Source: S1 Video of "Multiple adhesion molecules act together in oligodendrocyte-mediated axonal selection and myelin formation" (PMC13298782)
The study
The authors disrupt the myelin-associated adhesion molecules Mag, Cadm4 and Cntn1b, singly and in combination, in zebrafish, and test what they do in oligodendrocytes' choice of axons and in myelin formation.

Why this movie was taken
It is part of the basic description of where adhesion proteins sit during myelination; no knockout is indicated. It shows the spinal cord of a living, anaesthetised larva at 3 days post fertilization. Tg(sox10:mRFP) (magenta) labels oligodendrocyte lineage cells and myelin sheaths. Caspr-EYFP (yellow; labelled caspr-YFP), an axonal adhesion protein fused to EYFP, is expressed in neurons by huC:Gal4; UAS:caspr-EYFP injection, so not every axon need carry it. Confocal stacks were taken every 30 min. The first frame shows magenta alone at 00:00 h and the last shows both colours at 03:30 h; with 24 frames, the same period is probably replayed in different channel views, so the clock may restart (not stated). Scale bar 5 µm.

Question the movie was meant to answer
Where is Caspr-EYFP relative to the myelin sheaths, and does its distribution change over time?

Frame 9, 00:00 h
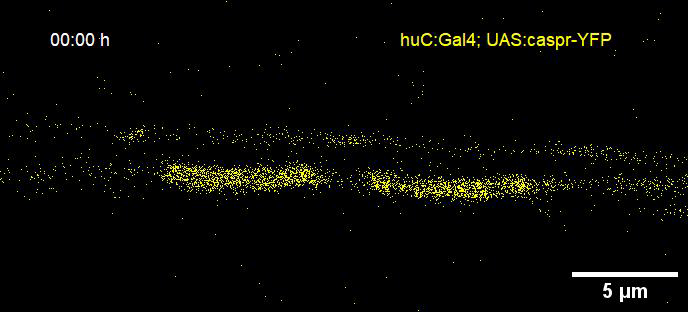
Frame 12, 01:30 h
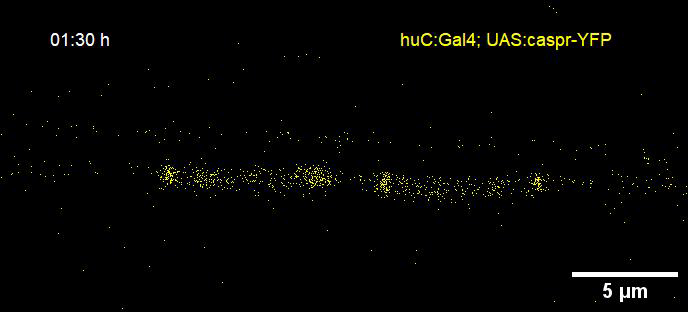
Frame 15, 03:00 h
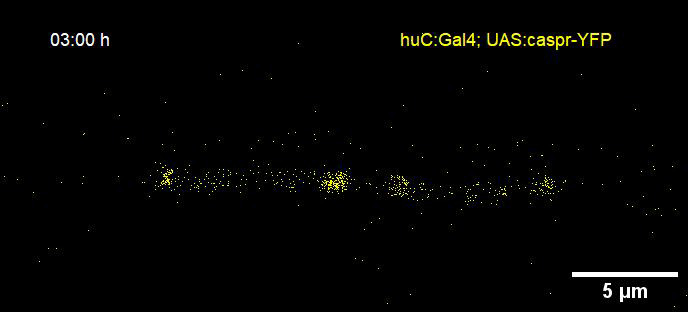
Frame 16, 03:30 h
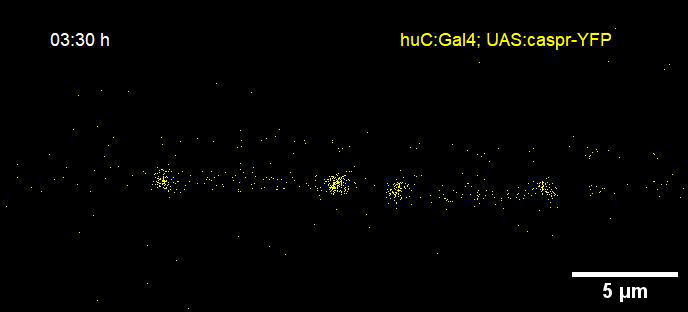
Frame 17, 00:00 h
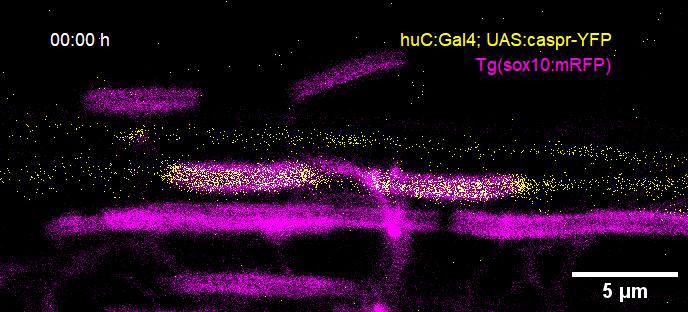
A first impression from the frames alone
Sheaths lengthen at one end only: the end facing a neighbour or bearing the process holds its spacing while the opposite end grows. Comparing 00:30 h with 03:30 h, the left sheath's inner Caspr focus and both right-hand foci are displaced the same way by about 1 µm each. Only the left sheath's outer focus moves the opposite way, by about half a micrometre. The facing foci end almost as far apart as they began, near 3 µm, with a transient widening between. If the three co-moving foci share a local displacement, the left sheath's net growth lies at its outer end, away from its neighbour and from the oligodendrocyte strand. This revises the notes, which place growth at the inner end. The same polarity recurs elsewhere. The uppermost right sheath grows almost wholly at its far end, with a fine process at its near end. The long central sheath gains length at its far end while its gap at the possible node stays about 1 µm. Inference: an end facing another sheath, or an end where the process enters, may be mechanically or adhesively locked. The movie cannot separate these two explanations. Individual positions carry errors of a few tenths of a micrometre, and the left inner focus can also be read as moving independently in steps.

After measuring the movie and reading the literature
One sheath lengthens; no end-locking rule
In this fish movie one of two young myelin sheaths on the same axon lengthens over three hours while the other keeps its length and the gap between them stays near 3 µm, but which end grew cannot be told, and other sheaths speak against a rule that ends carrying the cell process are locked.

Two myelin sheaths sit on one Caspr-EYFP axon in a 3 dpf zebrafish larva. The claim is that ends facing each other, or bearing the oligodendrocyte process, are held while the opposite ends grow. The decisive test, a landmark on the labelled axon, cannot be run in this movie. The process-end test could be run in S6 and came out against the claim.

The positions are right. From 00:30 to 03:30 h the left sheath's outer Caspr focus moves 0.53 µm left, while its inner focus and both foci of the right sheath move 1.09, 0.91 and 0.82 µm right. So 1 of 2 sheaths lengthens, at 0.57±0.04 µm/h; the other does not (-0.04±0.05 µm/h), and the facing gap of this one pair stays at 2.9-3.3 µm. Bootstrap errors are small, so this is not counting noise, although both dyes bleach strongly. The transient widening is not convincing.

The title does not follow. After 00:30 the right sheath grows at neither end, although its outer end has no visible neighbour. Its outer edge did move 0.57 µm in the first half hour, when the inner edge was hidden, so earlier growth is possible. For the left sheath, the growing end depends on what is held fixed. With the right sheath as reference, growth is at the outer end. With the node-like gap on the adjacent axon as reference, both ends advance by about 0.8 µm and the right sheath slides. The references disagree most at 02:00 h, so tissue at different heights is shifting differently.

In the same movie the uppermost right sheath does grow almost wholly at its far end, with a fine process at its near end, and the long central sheath extends left while its right gap stays about 1 µm until too dim. The upper-left and lower sheaths show no clear one-ended growth.

In wild-type S6, 2 of 2 measured sheaths advanced at the process-bearing end: about 5 µm against 1 µm at the outer end, and nearly 6 µm against none, the latter after an earlier 2 µm move the other way. Counting both movies, the process-bearing end was held in 1 of 3 sheaths. Unequal growth of the two ends was seen here, but where the process enters did not set its direction.

The source paper prints the same sheaths in S1D Fig to show Caspr relocation and does not measure ends or gaps. The nearest paper opened already describes nascent sheaths that extend, stall or retract over 3 h with neighbours as possible barriers.

Verdict: real measurements in one pair, an ordinary case of variable sheath growth, and an unsupported general rule; cause untested.

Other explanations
1. Neighbour-facing ends locked (about 10%). For: gap steady in 1 of 1 labelled pair; the central node-like gap also about 1 µm until 03:00. Against: of the 2 outer ends on the labelled axon at most 1 grew after 00:30, so facing a neighbour does not separate growing from static ends. In S6 a gap between two left-hand stretches closes around frame 40; whether they share an axon is unknown.
2. Process-bearing ends locked (under 5% as a rule). Held in 1 of 3 sheaths measured (uppermost right, main movie). Against, S6: upper right sheath, process-bearing end 473 to 442 px (about 5.1 µm), outer end 521 to 527 px (about 1 µm), frames 34-44; lower right sheath, process-bearing end 510 to 475 px (about 5.7 µm), frames 44-53, outer end not advancing (6.1 px/µm). Counter to this: the lower sheath's process-bearing end had first moved the other way by about 2 µm in frames 34-44.
3. Left inner end advances and the right sheath slides away at constant length (about 10%). Fits the adjacent-node reference; no axonal landmark.
4. Bleaching artefact: rejected for the left length increase (compact foci, change far above error); possible for the dim central and upper-left edges.

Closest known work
Nearest: PMC7523326 (opened): nascent zebrafish sheaths over 3 h extend, stall or retract; neighbouring sheaths were counted as barriers within 6.5 µm and did not explain growth differences between axon types. Same: scale, age, variable growth, neighbour question. Differs: growth per sheath, not per end; no Caspr foci. Left as new: only one pair's foci tracked over 3 h.
PMC8445327 (opened): zebrafish; axonal vesicle fusion marks the bare heminodal domains into which sheaths grow. Differs: no locked facing end.
PMC5387178 (opened): mouse, fixed tissue; Caspr/Nfasc155 complexes promote convergence of neighbouring processes. It predicts closing, not a held gap.
PMC6252314 (review, opened), summarising Auer et al. 2018 (original not opened): sheaths grow variably then stabilise; after ablation neighbours regrow into the gap, essentially the proposed test.
PMC6912162 (opened): Caspr and Neurofascin B promote sheath growth; no end polarity in the passages read.
PMC10198724 (opened): repeated ensheathment; nothing on end polarity for the words searched.
Prefigured Neurofascin clusters stopping sheath ends is recalled from memory; two searches did not return that paper.

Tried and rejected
Whole-frame drift correction: rejected, because sheaths at different heights shift differently. Fitted edges for the central sheath's right end: rejected, poor fits where the strand overlies it. Magenta edges at the facing ends run into the oligodendrocyte strand, so Caspr foci were used. In S6, readings of 400 px for the upper sheath's near end, with the -9.4 µm and -3.06 µm/h summaries that include them, come from merging with another sheath and were discarded; only the first 11 readings were used.

